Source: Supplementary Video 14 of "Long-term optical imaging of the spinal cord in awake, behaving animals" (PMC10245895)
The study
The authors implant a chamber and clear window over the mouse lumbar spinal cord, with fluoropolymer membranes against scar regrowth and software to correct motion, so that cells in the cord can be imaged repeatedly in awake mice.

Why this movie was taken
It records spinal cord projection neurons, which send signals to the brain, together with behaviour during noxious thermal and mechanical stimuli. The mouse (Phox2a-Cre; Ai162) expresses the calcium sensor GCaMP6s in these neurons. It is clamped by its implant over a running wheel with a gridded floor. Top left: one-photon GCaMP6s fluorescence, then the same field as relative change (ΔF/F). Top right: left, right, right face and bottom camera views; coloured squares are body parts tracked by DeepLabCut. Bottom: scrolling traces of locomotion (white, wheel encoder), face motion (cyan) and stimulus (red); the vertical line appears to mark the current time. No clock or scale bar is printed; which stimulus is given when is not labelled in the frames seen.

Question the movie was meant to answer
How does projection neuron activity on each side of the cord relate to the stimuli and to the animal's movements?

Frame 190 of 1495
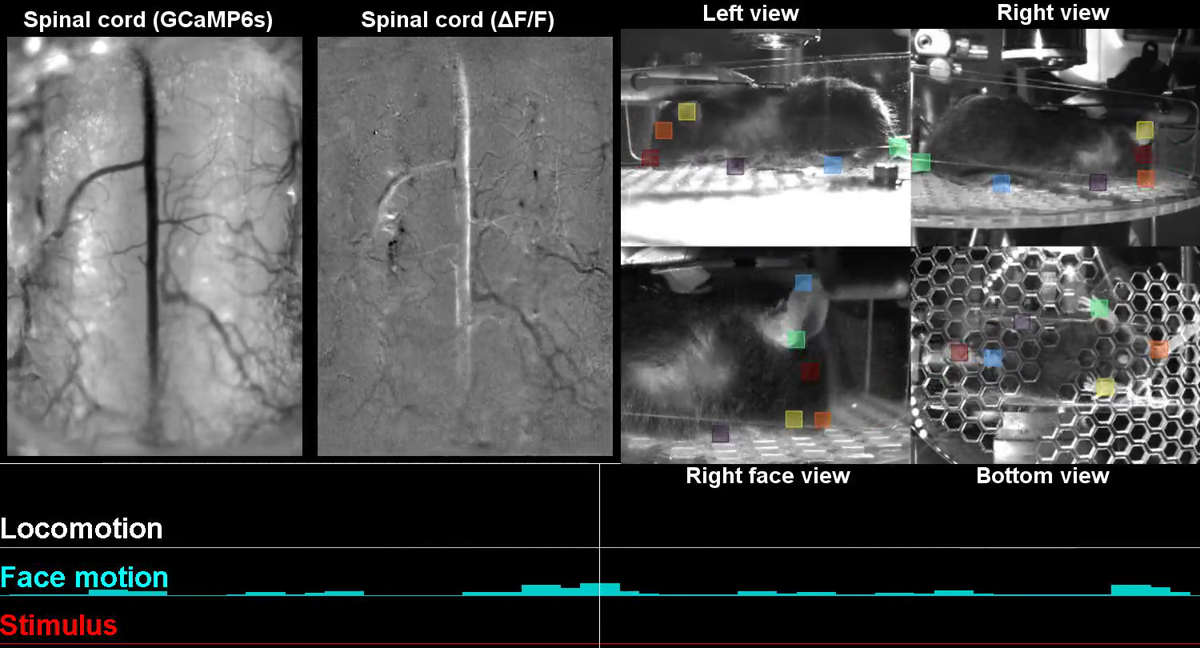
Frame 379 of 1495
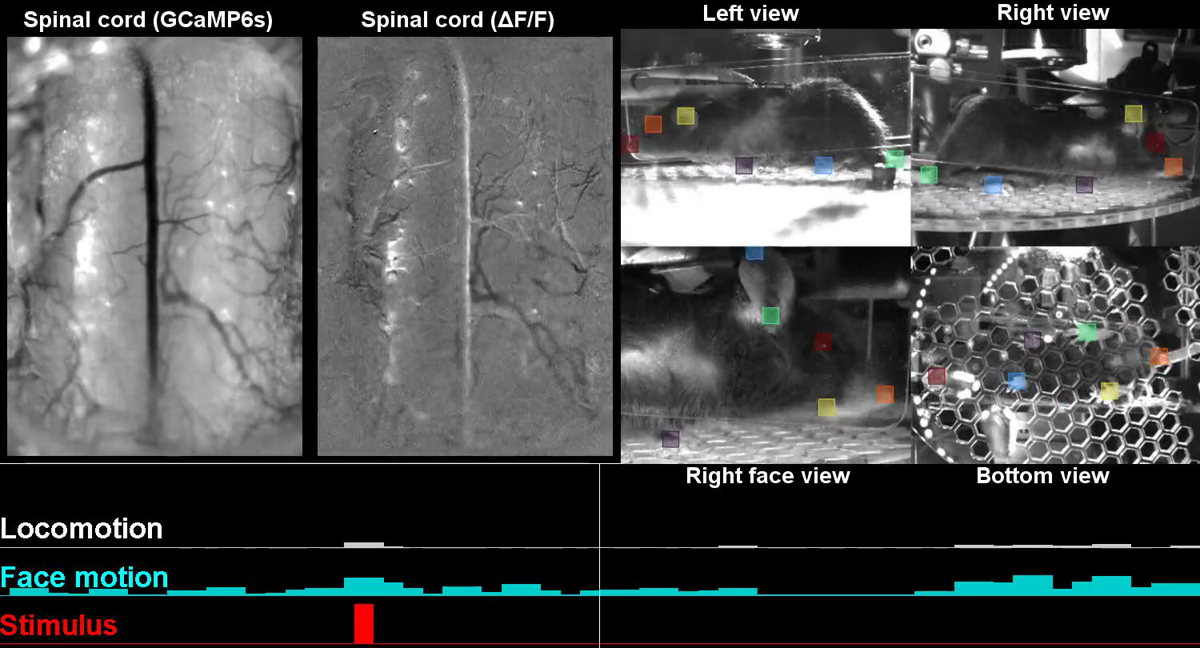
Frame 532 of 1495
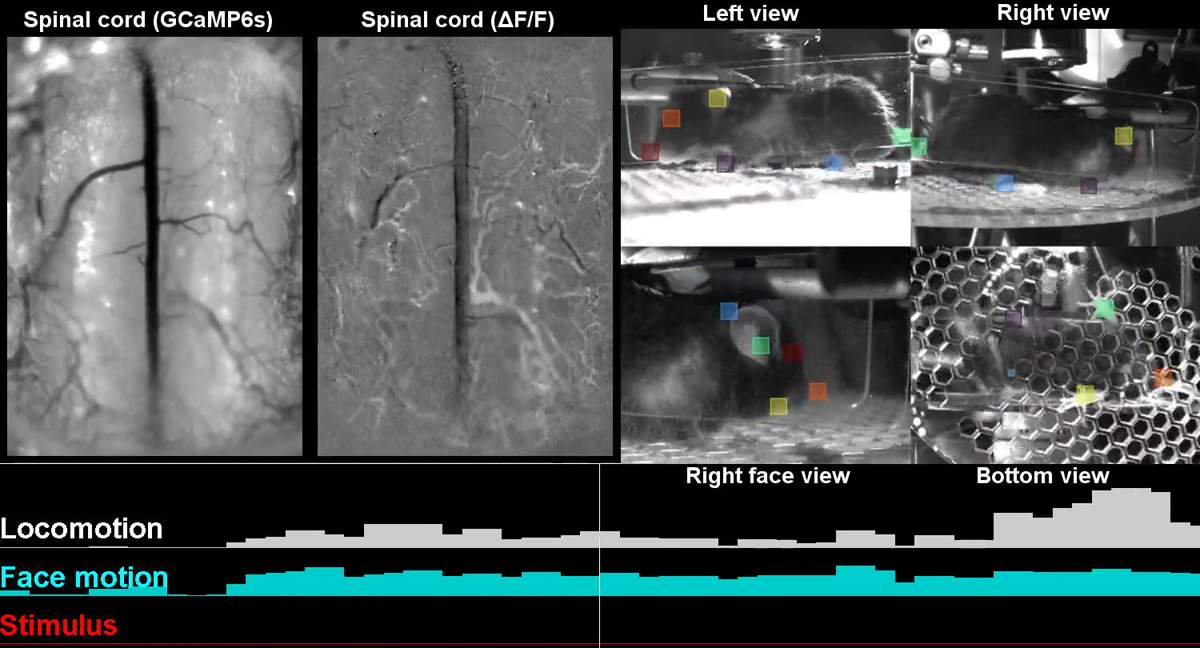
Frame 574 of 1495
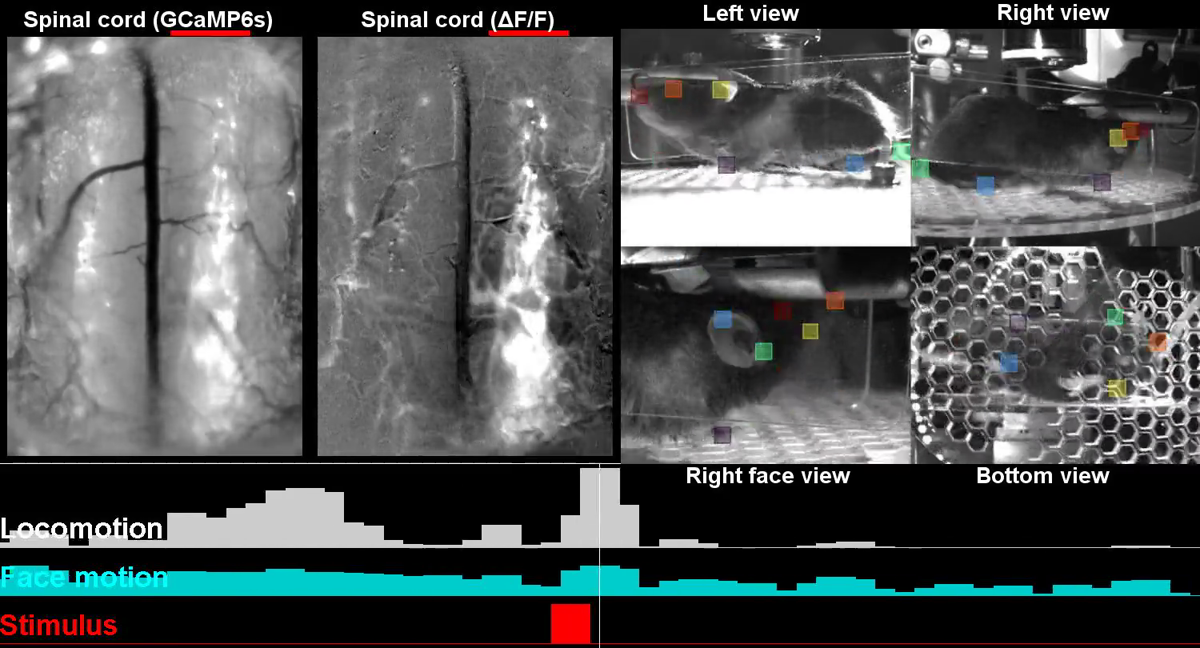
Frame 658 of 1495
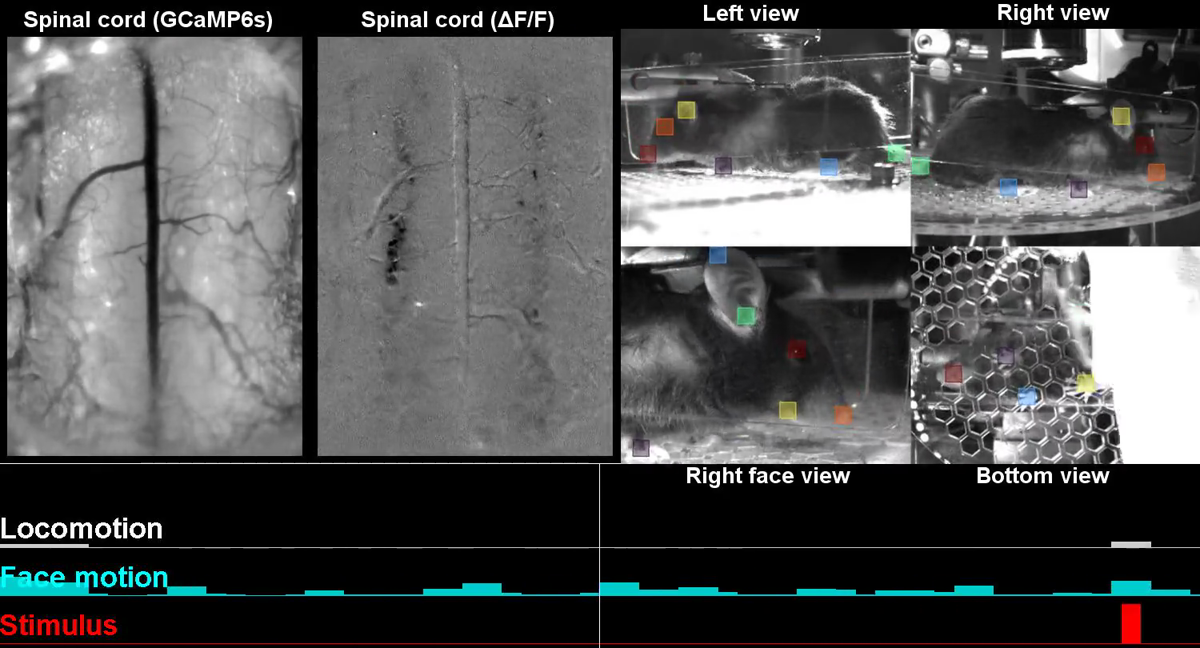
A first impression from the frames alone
A small group of projection neurons steps between raised and lowered resting calcium and holds the low state for tens of frames. Seen: the same patch lies below baseline in ΔF/F at 43, 641-683, 1110-1153 and 1495, and at or above baseline in between. By my notes it drops after the sixth and seventeenth pulses (by 634 and 1111) and after a small movement (1474). Raw GCaMP6s falls too, with little shift. The low state ends abruptly: with a weak facial bout (79) or with stimulation of the opposite side (688, 1156). Established: GCaMP6s can report a fall only if there was ongoing calcium to lose. Inference: these cells fire tonically and can be switched off and on, by local inhibition, descending control or a spike after-effect. A step-like, held state differs from the graded decay expected after a noxious burst. Counter-example: the strong same-side fourth, eighth and eleventh responses left no equally clear low state.

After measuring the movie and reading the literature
A patch of spinal neurons dims after heat
In one awake mouse, a compact patch of neurons that carry signals from spinal cord to brain dimmed below its resting level for about half a minute after both of the hot-water drops on the left hindpaw, but it also dimmed twice, more weakly, with no heat, so a special link to heat is likely but not proven.

What is missing comes first. There is no second colour, no recording of inhibition, no skin temperature and no usable paw tracking, and 2 of the 4 low episodes had no heat. The cause is therefore untested.

What is seen: one left-side patch of projection neurons loses raw fluorescence and holds the loss. The two clearest falls, 10 and 18 grey levels, cannot be made by a one-pixel shift (2.5 at most) or blur (0.6 at most). 1069 of 1127 pixels that fell the first time fell the second, though the area was larger then. Since GCaMP can report a fall only if there was calcium to lose, the cells were probably active at rest (inference).

Fig. 5f-g plots this session and identifies the stimuli. The two clearest lows follow both hot-water applications to the left hindpaw, and both end at right air puffs. Of 18 stimuli these two leave the lowest levels, 183.4 and 179.8; the other 16 are 194 or more. By size of change, however, first right pinch (-13.5, from a raised level) lies between them. Shifting the pair in time gives two lows in 14 of 463 positions. Heat was chosen after the lows were seen.

Heat excites mainly cells outside the patch, and right air puff excites mainly the patch. The fall correlates with the right air-puff response (rho -0.74, -0.62), but also with resting brightness (-0.66), and this was not controlled. Several patch ROIs are excited by heat before they fall, so a spike after-effect is less likely but not excluded.

The first reader's switch is weakly supported. Two levels fit quiet frames after 450, but one fits all quiet frames better; entry is a decay and the low creeps up. The two heat lows end with a stimulus that drives these cells directly. The early low ends at 79 without one, which favours the switch.

My leading reading, at 30%, is withdrawal of cool-driven input. Mouse C-fibres with this behaviour are known (PMC7272120) and the Phox2a lineage has a putative cold-selective class. Against it: the patch is not cold-selective, cold-selective cells have little spontaneous input ex vivo, the right side shows no mirror, and two lows follow movement alone. Heat-recruited inhibition and paw contact remain open.

The text read reports no fall, and the heat maps start at or just above zero. Extended Data Fig. 9 was not opened. Deciding tests: re-plot the same mouse's five-block session with negative values; warm the paw innocuously; add a calcium-independent colour; track the hindpaw.

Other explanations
1. Inhibition recruited by heat (local or descending), about 25%. For: caudal cells burst as the patch falls. Against: other noxious stimuli leave no low. Untested.
2. Loss of drive from paw posture or contact, about 20%. For: the 2 of 4 lows without heat follow small movements. Against: nothing decisive; the bottom view is obscured and marker detection failed.
3. Intrinsic bistability (first reader), about 10%. For: two levels after frame 450, abrupt ends, and the early low ends at 79 with a facial bout and no stimulus. Against: graded entry, creep within the low, one level preferred over all quiet frames. For the two heat lows the end stimulus excites these cells directly.
4. Spike after-effect, about 10%. For: several patch ROIs, e.g. (250,82), peak strongly at both heats before falling, and the second heat gives one of the highest patch peaks. Against: equal peaks after cold or puff leave no low. Saturation hides true size.
5. Artefact, about 5%. For: local image gradient falls 5-9% in both heat lows (6.62 to 6.27; 6.92 to 6.32), and the medial background rises slightly. Against: simulated blur and shift are far too small; gradient is unchanged in the end low. Local haemodynamics are not excluded.
6. Quiet behaviour alone: face motion is lower in the lows (4.4 v 8.1), which favours it; but quiet non-low frames after 330 average 195.9.

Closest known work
Nearest: PMC7272120 (opened), mouse C-fibres with ongoing cool-driven firing at 27 C are suppressed by warming. Same sign and stimulus class; differs in being primary afferents ex vivo. What is left as new is only a held fluorescence fall in a patch of spinal projection neurons in one awake mouse after 2 of 2 left heats.
PMC11161781 (opened): Phox2a-lineage includes a putative cold-selective TRPM8-innervated class (ALS3); heat preferentially activates ALS2. No imaging of a fall.
PMC13171105 (opened, passages): cold-selective lamina I cells have low spontaneous EPSC frequency ex vivo, which speaks against strong ongoing drive.
PMC8374708 (opened): anaesthetised imaging; cooling responses adapt; no heat suppression in passages read.
PMC4853475 (opened): dorsal horn imaging in behaving mice, state-dependent spontaneous rate; no heat suppression in passages read.
PMC7303281 (review, opened), PMC5214752 and PMC10030868 (opened by keyword): nothing relevant found.
Ran et al. 2016 was seen only in a reference list; cat thermoreceptive lamina I cells inhibited by warming are recalled from memory, not tested.

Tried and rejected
Shift and defocus: 3.5-fold or more too small. Global brightness or bleaching: background and right side do not follow. Quiet behaviour as sole cause. Mirror effect on the right after right heat: 6% of band pixels fell v 20% on the left, scattered, no patch. Clean bistability over the whole movie: not supported. Paw posture by marker colour: tracking failed, settles nothing. The falls after first right pinch (-13.5) and first right heat (-7.1) end at 195.4 and 194.1, a return from a raised level rather than a low; by size of change alone, first right pinch ranks between the two left heats, so the heat claim rests on level reached, not on change. Second left pinch gave a small fall (-4.9).

